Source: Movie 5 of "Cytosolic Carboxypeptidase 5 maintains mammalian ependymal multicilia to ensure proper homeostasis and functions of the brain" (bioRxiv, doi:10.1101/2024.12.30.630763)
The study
CCP5, encoded by Agbl5, is an enzyme that removes glutamate side-chains from proteins such as the tubulin of cilia. The authors made mice with the Agbl5 M1 allele, in which the region encoding the N-terminal domain and part of the carboxypeptidase domain is replaced by a tdTomato reporter, and examine the multiciliated ependymal cells that line the brain ventricles.

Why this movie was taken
It records live cilia in a homozygous mutant (Agbl5 M1/M1) at postnatal day 15; a separate movie shows wild-type at the same age. Freshly dissected whole-mount lateral ventricle wall, single greyscale panel. Cilia are labelled with SiR-tubulin, a live microtubule dye (bright = cilia). Spinning-disk imaging at 37 °C, 100 frames per second, 5 ms exposure; 50 frames, printed clock 0 to 490 ms. Scale bar 10 µm. Grey arrows, drawn by the authors, point to cilia clusters they singled out.

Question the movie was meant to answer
Do the cilia move at this age, and how does their movement compare within a cluster and between neighbouring cells?

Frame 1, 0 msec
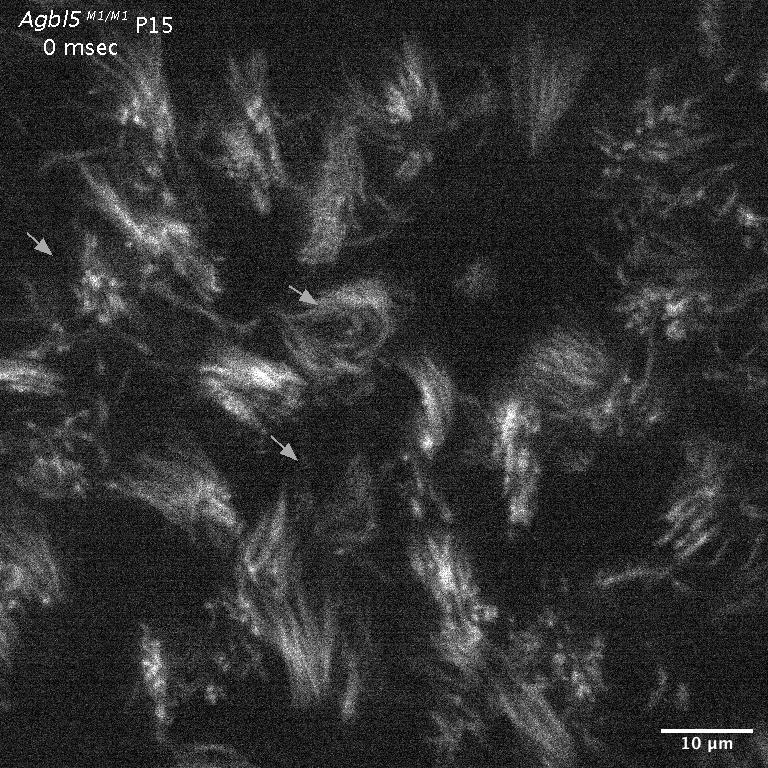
Ependymal cells line this ventricle wall, and each carries a tuft of motile cilia on its apical surface. In a healthy ependyma, dynein motors slide the doublet microtubules of each axoneme to bend the cilium. Basal bodies docked in a common orientation let a tuft sweep one way, and planar polarity aligns neighbouring cells so that together they propel cerebrospinal fluid. Glutamate side-chains on axonemal tubulin tune dynein activity, and CCP5 trims them. The mutant should therefore carry excess glutamylation, though SiR-tubulin reports microtubules, not that modification. The recording asks whether these cilia beat, and whether they do so together within a tuft and between cells.

At P15 the mutant cells have plainly built multicilia: SiR-tubulin marks many tufts, with individual axonemes roughly 10 µm long resolvable in several. Order varies between cells. Some tufts lie as parallel brushes or fans, the central arrowed one curls into a loop, and toward one side cilia are splayed or appear as short pieces and dots, probably because they cross the focal plane steeply. Adjacent tufts often point in different directions. That could reflect misaligned basal bodies, but also different beat phases or cilia bent by dissection, so one instant cannot establish motility or a polarity defect.

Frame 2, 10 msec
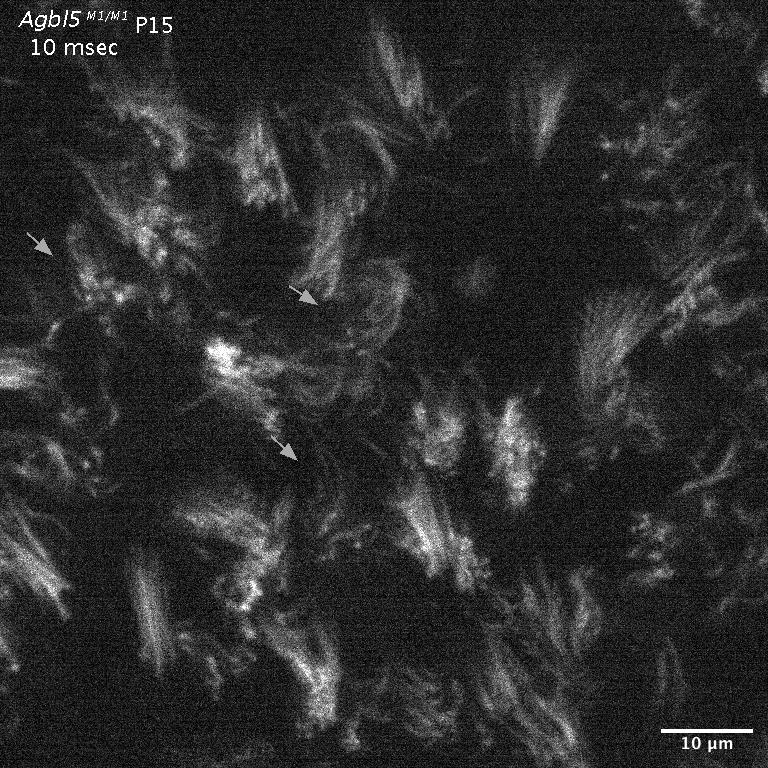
The mutant cilia are motile: within 10 ms most tufts have bent into new shapes. Cells shift by different amounts and in different directions while a few tufts stay nearly in place, so tissue drift cannot explain this. Displacements of several micrometres this fast point to dynein-driven beating, so losing CCP5 has not abolished axonemal sliding, although flow from neighbours could drag some cilia passively.

The central arrowed tuft has opened from a closed curl into a looser arc, and the bright tuft beside it has gathered at one end while its other cilia splay. A curved tuft nearby has become a compact ring, whereas the fan at the top has only narrowed above a fixed base. Ependymal cilia typically beat at tens of hertz, so 10 ms is a sizeable part of a cycle; neighbours are probably in different phases. Beat phase therefore explains some of the mixed directions noted earlier, but two frames cannot show whether cilia within a tuft share a rhythm or stroke axis.

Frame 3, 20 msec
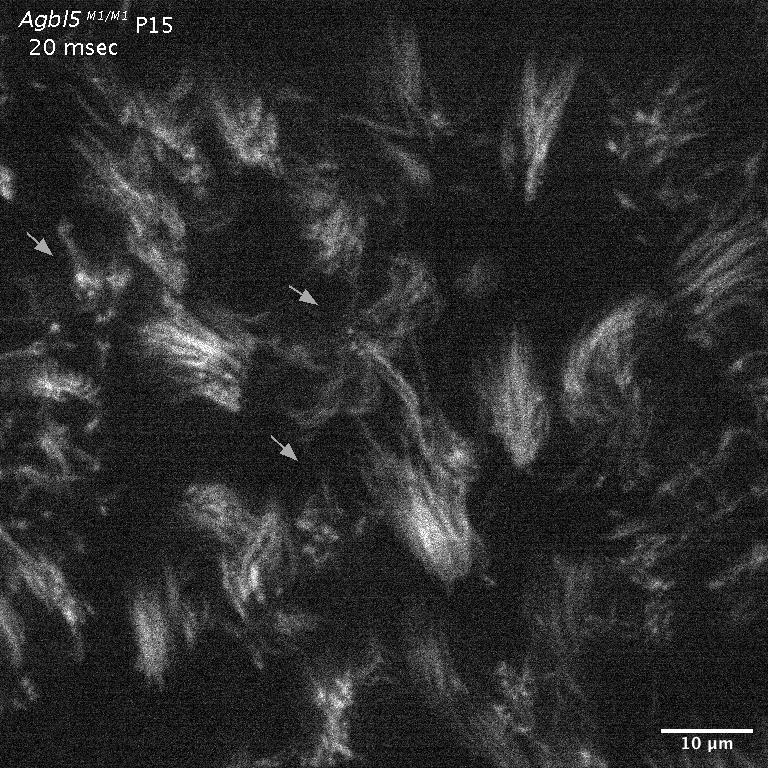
The mutant cells keep beating at different phases, and some tufts move as units. Beside the central arrow, the bright tuft that was bunched at one end has spread into a brush of nearly parallel cilia. Below and to its side, a compact tuft now shows long cilia converging on one end. The large fan across the field has bent into a hooked arc, its cilia curving together. So without CCP5, many cilia within a cell can still bend in near synchrony, probably through hydrodynamic coupling and similarly oriented basal bodies.

The arrowed clusters look less orderly. Around the central one, cilia run in at least three directions: a tangle, a loop and a long curved bundle, although the bundle may belong to the neighbouring tuft. The lower one has become short pieces and dots as cilia leave the focal plane, while the left one changes less. This hints at poor coordination within some cells, but one interval cannot separate that from overlapping tufts.

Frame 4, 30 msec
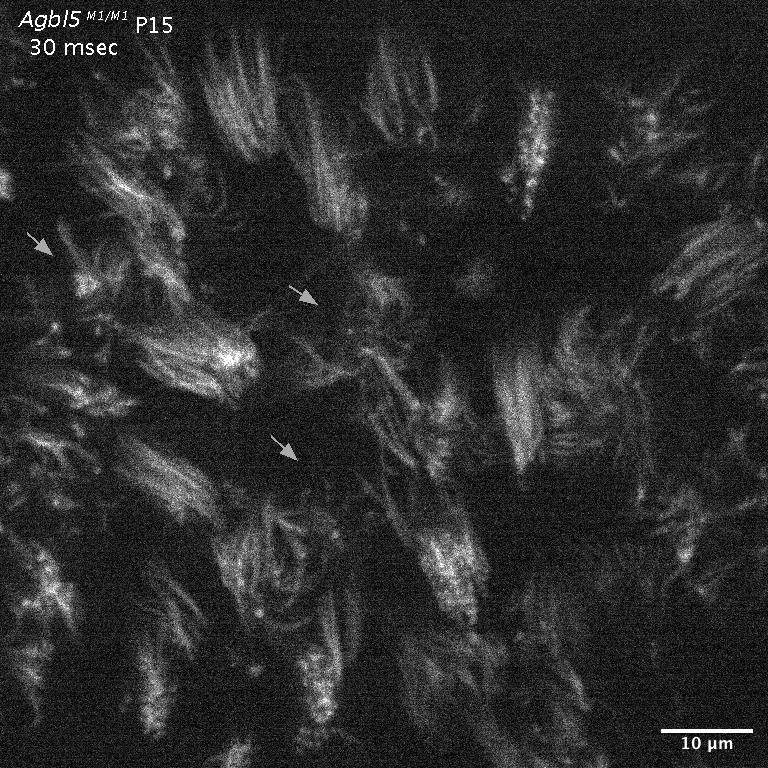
The mutant tufts are swinging through different parts of their stroke, with whole tufts tilting in and out of the focal plane. The fan at the top has become a narrow column of dots, as expected if its cilia now stand steeply and are cut in cross-section. Several tufts nearby have done the reverse, laying out long, parallel cilia. Within these cells many cilia still tilt together, while neighbouring cells are out of phase.

The cluster at the lower arrow contrasts with this. Where there were mostly dots, long cilia now curve in opposing directions, forming a whorl with the adjacent tuft. Either their beats are poorly aligned within a cell, possibly because basal bodies differ in orientation, or two overlapping tufts are crossing. The large fan that curved as one arc has spread out as it swings toward the bright tuft beside it. Its cilia are probably passing through the turn of the stroke slightly one after another, so this spreading need not mean that they have lost synchrony. The left arrowed cluster again moves little, suggesting weak or restricted beating.

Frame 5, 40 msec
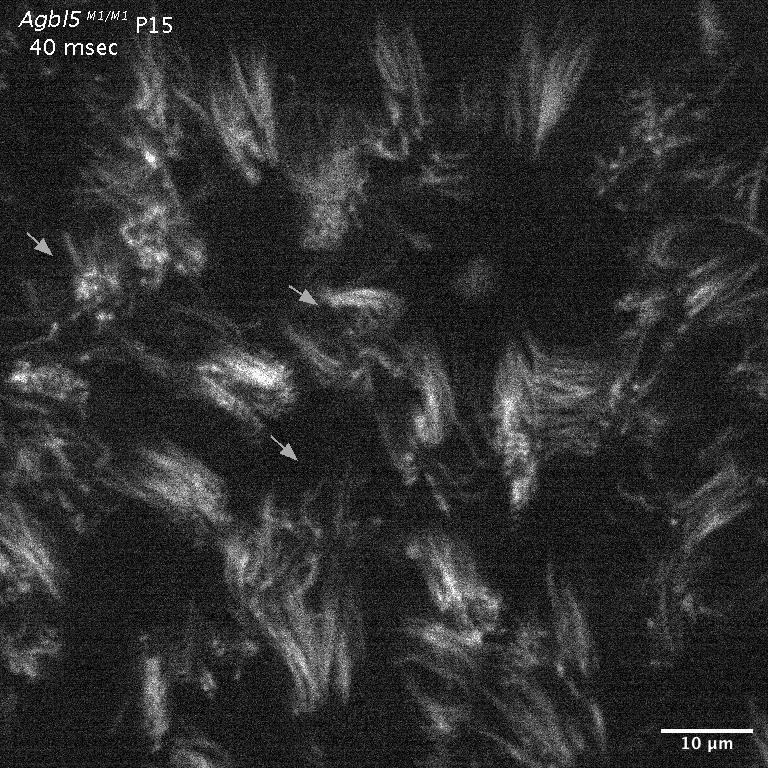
The mutant tufts keep cycling through their strokes, and at least one returns to an earlier posture: the tuft at the top, cut as a column of dots 10 ms ago, again fans out from a narrow base. That return suggests repetitive, dynein-driven beating, though too few frames have passed to give a frequency. Near the left arrow, a neighbouring tuft does the reverse, its long bundle giving way to a cluster of dots and loops.

At the central arrow, hazy cilia have gathered into a tight bundle, while those just below lie at a steep angle to it. Some cilia there move together, but apparently as subgroups with different stroke axes or phases, unless two cells overlap. Below the lower arrow, the whorl has opened into long cilia that run together at one end and still cross at the other, so the disorder is partial. The left arrowed cluster barely shifts again, strengthening the case for restricted beating.

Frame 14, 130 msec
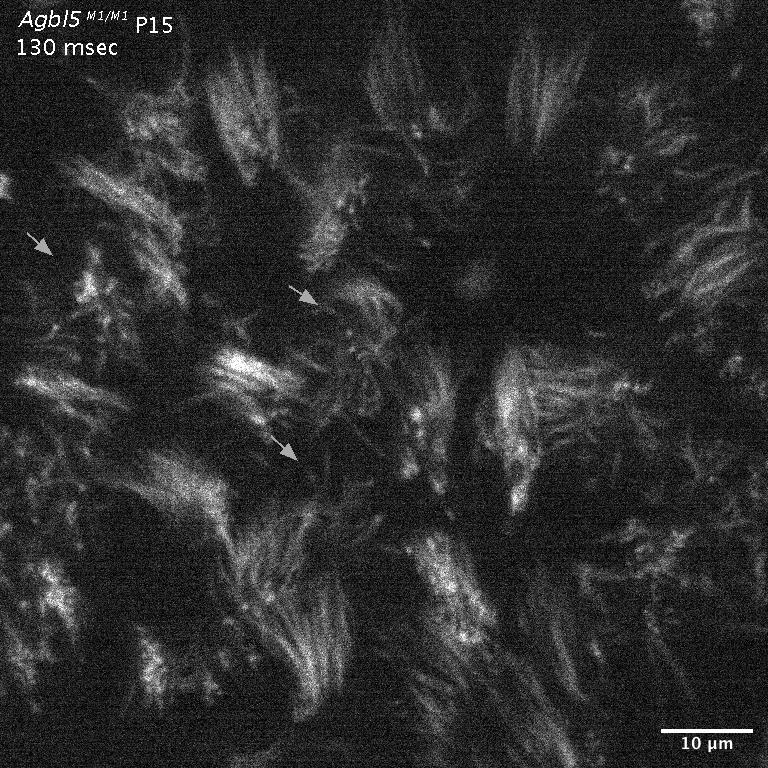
Many mutant tufts now prove rhythmic. The large fan has again spread sideways beside its bright column, the top tuft has fanned out once more, and the crossed tufts below the lower arrow nearly match their 40 ms posture. These returns fit about two cycles in 90 ms, or roughly 22 Hz. Losing CCP5 therefore leaves dynein able to drive fast, repeatable beating in many cells.

Neighbours do not all keep that rhythm: a tuft near the left arrow has long bundles where it had dots and loops, probably through a different frequency or phase. The central arrowed cluster is rhythmic too. Its cap of cilia closed at 0, 40 and 90 ms, close to its neighbours' rate, and is gathering again now, while the cilia on its other side are still spread. Subgroups with different timing and stroke axes therefore explain its tangle better than irregular beating. The left arrowed cluster changes shape within a small area, and its two-pronged outline of 20 ms returned near 100 ms, so its movement is restricted and perhaps slower, rather than absent. Because the whorl below the lower arrow recurs, overlapping but regular tufts now explain it better than erratic beating; the sparse cilia nearer the arrow remain disordered.

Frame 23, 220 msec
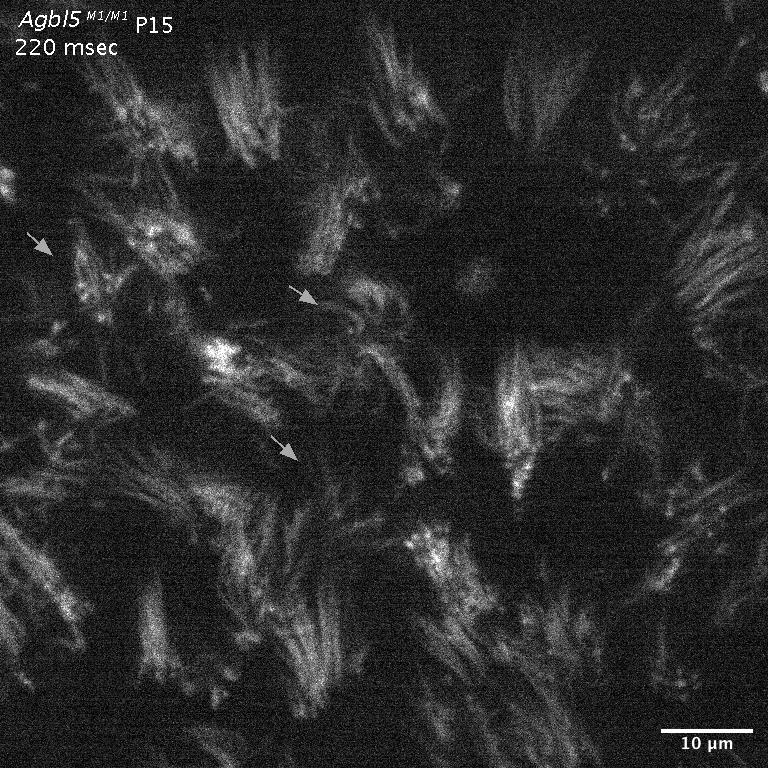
The mutant cells sustain their beat, but each keeps its own rhythm. The large fan again spreads sideways beside its bright column, and the top tuft fans out again, as expected after two more cycles at about 22 Hz. The bright tuft near the central arrow has run ahead of that schedule, from parallel cilia to a bunched head, suggesting a slightly faster beat. The cell near the left arrow shows a ring of dots instead of long bundles. Such drift is expected if fluid coupling between these cells is weak.

At the central arrow the looping cap recurs while the cilia below it differ, so subgroups with separate timing now fit better than wholly irregular beating. Just below, a tuft splits into two diverging bundles, though two cells could overlap there. The left arrowed cluster still moves only within its small area, and the sparse cilia near the lower arrow still point several ways. Whether misoriented basal bodies or altered dynein control underlies this cannot be read from SiR-tubulin.

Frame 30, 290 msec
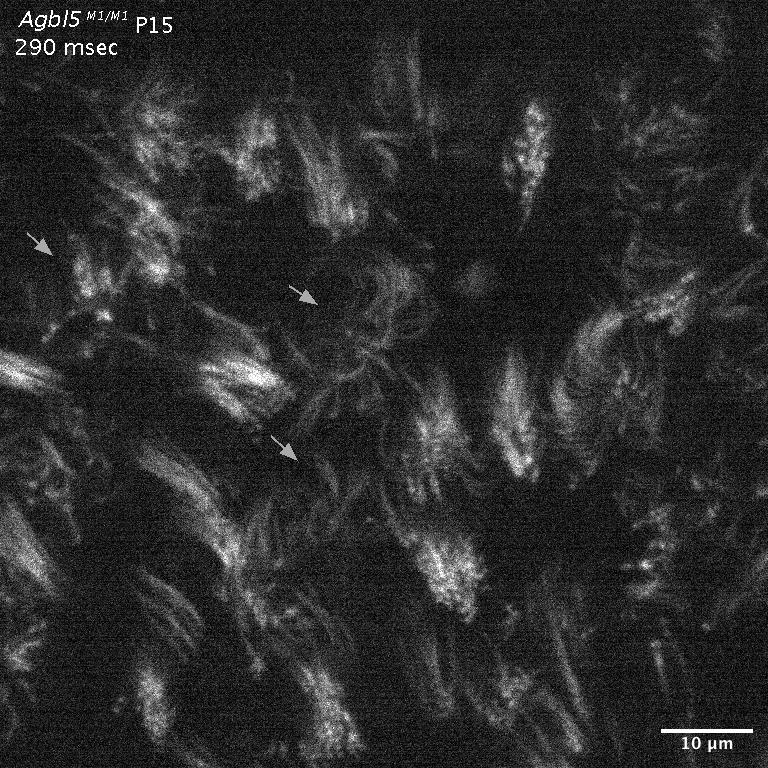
The mutant ependyma keeps beating without slowing or falling into step across cells. The top tuft runs from a column of dots through a fan and back to dots in about 40 ms. The large fan regains its hooked arc on the same schedule, and the bright tuft near the central arrow its compact, drawn-in bundle. These tufts beat at roughly 22 to 24 Hz, so the earlier 22 Hz is better read as a range. Dynein-driven beating is therefore robust without CCP5.

The central arrowed cluster contains more than one rhythm. Its cap closed near 230 and again near 270–280 ms, about the neighbours' rate, but the arm of cilia on the opposite side closed near 260 ms, between those two strokes. Both groups are now open, their cilia radiating from near one point. Groups of cilia with different stroke axes and frequencies would explain this, although overlapping cells remain possible. The left arrowed cluster has not repeated its shape after about 50 ms, so it does not follow this fast rhythm; its movement stays restricted and is probably slower. Sparse cilia at the lower arrow still curve in different directions, consistent with poor alignment there.

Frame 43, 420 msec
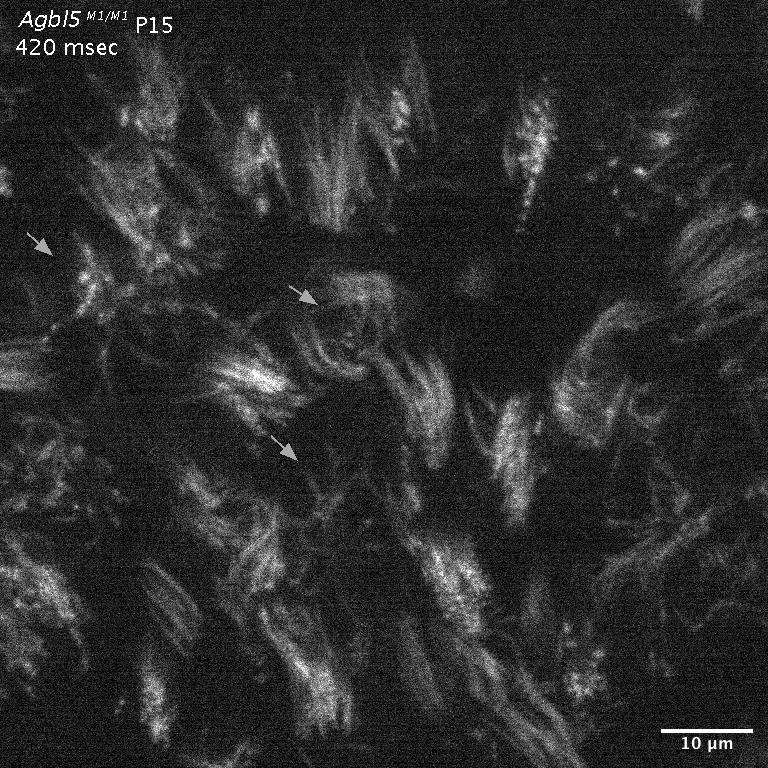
The mutant cells hold their beat through about three more cycles. The top tuft again appears as a column of dots, the large fan as a hooked arc and the bright tuft near the central arrow as a compact bundle, all as 130 ms earlier, so roughly 23 Hz fits all three. Matching postures do not make them locked, because 10 ms sampling hides small differences. The bright tuft beats near 24 Hz and the bright column beside the large fan near 22 Hz, so the first gains about a quarter of a cycle in these 130 ms. Similar dynein output with weak fluid coupling would explain rates that are close but not shared.

The arrowed clusters differ in organisation and timing. At the central arrow, the cap and the cup-shaped arm now close together around a common centre, as they did near 320 and 370 ms, after closing alternately around 230–260 ms. The arm beats more slowly, near 19 Hz against about 22 Hz for the cap, so the two drift in and out of step while bending along different axes. At the lower arrow, sparse cilia shrink to dots and then cross again, but no fast rhythm like their neighbours' is evident. The left cluster still changes shape in place. Misaligned basal bodies could explain the mixed directions better than failing motors, but overlapping cells remain possible.

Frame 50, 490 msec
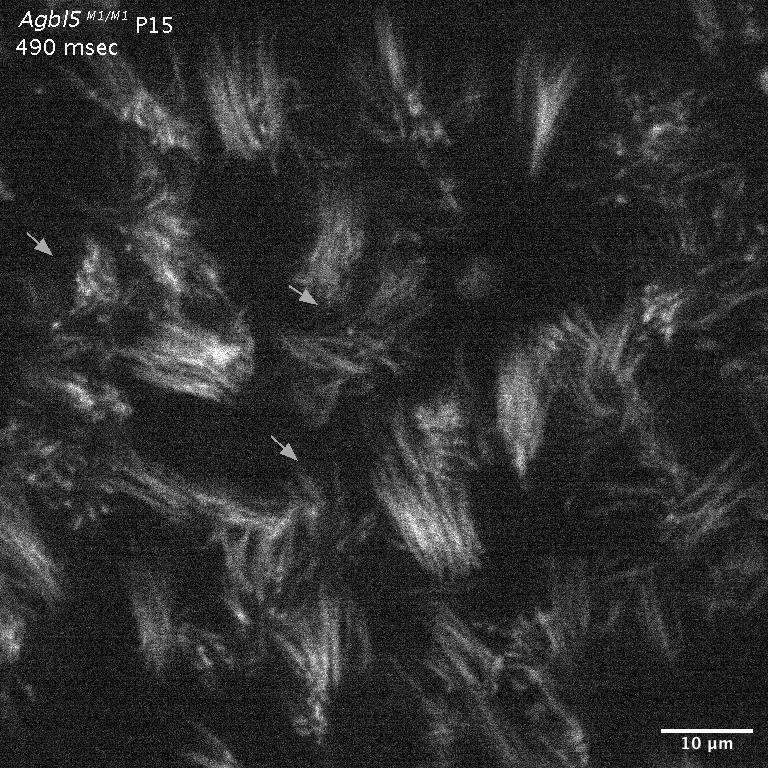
The mutant ependyma is still beating as the recording ends, after roughly 11 cycles without visible fatigue. The top tuft went from fan to column of dots and back to fan in the last 40 ms, and the bright tuft near the central arrow and the brush beside the lower arrow also regained their earlier postures, fitting 23 to 24 Hz.

Stroke direction looks less uniform than rhythm. Below the lower arrow, a long bundle meets a brush at a steep angle, as it did one beat earlier. Such a recurring angle points to a lasting difference in orientation, probably of basal bodies, though two cells may meet there. At the central arrow the cap closed near 460 ms and has opened again, so the splayed and crossing cilia now are a regular stage of that cluster's beat, much as at 440 ms. What persists is that its groups bend different ways around one centre. The left cluster still moves in place. CCP5 loss thus spares motility here but coincides with uneven coordination; attributing that to the mutation needs the wild-type movie.

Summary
Multiciliated ependymal cells propel cerebrospinal fluid when dynein bends their axonemes and aligned basal bodies make cilia stroke along a shared axis [PMC7840914]. At P15 these Agbl5 M1/M1 cells carry tufts of long, SiR-tubulin-labelled cilia, and most tufts had changed posture by 10–20 ms. Many cells then repeated the same strokes until 490 ms. In the kymograph, the bright tuft below the central arrow crosses the line about twelve times, roughly every 42 ms, or 24 Hz, without slowing. Other clear tufts beat at about 21.5–24 Hz. Dynein-driven beating is therefore fast and sustained without normal CCP5; clear tufts in the wild-type movie of the same age beat at about 18–22 Hz.

Organisation was uneven. Many tufts bent as coherent brushes, but at the central arrow groups of cilia curved different ways around one centre. The cilia at the lower arrow were sparse and pointed several ways, and the left arrowed cluster moved only within a small area. Misoriented basal bodies could explain the mixed directions, but SiR-tubulin shows neither basal bodies nor glutamylation.

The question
The movie answers the motility part clearly: the cilia beat, as 0 to 20 ms and the whole kymograph show. Within a cluster, the best evidence is at the central arrow. Its cap closes about every 46 ms (22 Hz) while the arm opposite closes about every 53 ms (19 Hz). They close together near 0–50 ms, alternately around 230–260 ms and together again at 320–420 ms. Both groups are rhythmic, but they differ in direction and timing; overlapping cells remain possible. Between cells, frequencies are close but phase and direction differ. In the wild-type movie cilia lie nearly parallel across the whole field (alignment about 0.8 on a scale from 0, random, to 1, parallel), whereas here alignment is about 0.4 and falls steeply from one tuft to the next. This measures the axis of the cilia, not the sign of their stroke. The mixed directions are therefore not just what P15 tissue looks like, though one field of each genotype cannot show that the mutation caused them.

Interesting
1. Separate tufts beat at similar but not identical rates, from about 21.5 to 24 Hz, and their relative phases slip by up to about a cycle over the recording. This suggests similar dynein output with weak fluid coupling. I am confident of the slip, less of its cause. Longer, faster recordings could test coupling, before and after raising viscosity or removing one tuft.

2. At the central arrow, groups beating near 22 and 19 Hz, and a third bundle near 20.5 Hz, radiate from a common region. Their basal bodies may be arranged in a whorl, or several cells may meet there; separate frequencies fit either. I am confident of the rhythms, but only low to moderate on a single cell. Imaging the same site live, then staining basal bodies, basal feet and cell borders, would distinguish these.

3. The left and lower arrowed clusters lack their neighbours' fast rhythm and instead show a weak recurrence about every 80 ms, near 12 Hz. Their cilia may beat slowly, be sparse or still maturing, or stand steeply. I am fairly sure of the missing fast rhythm, less of the slow one. Fast imaging at several depths and scanning electron microscopy would test this.

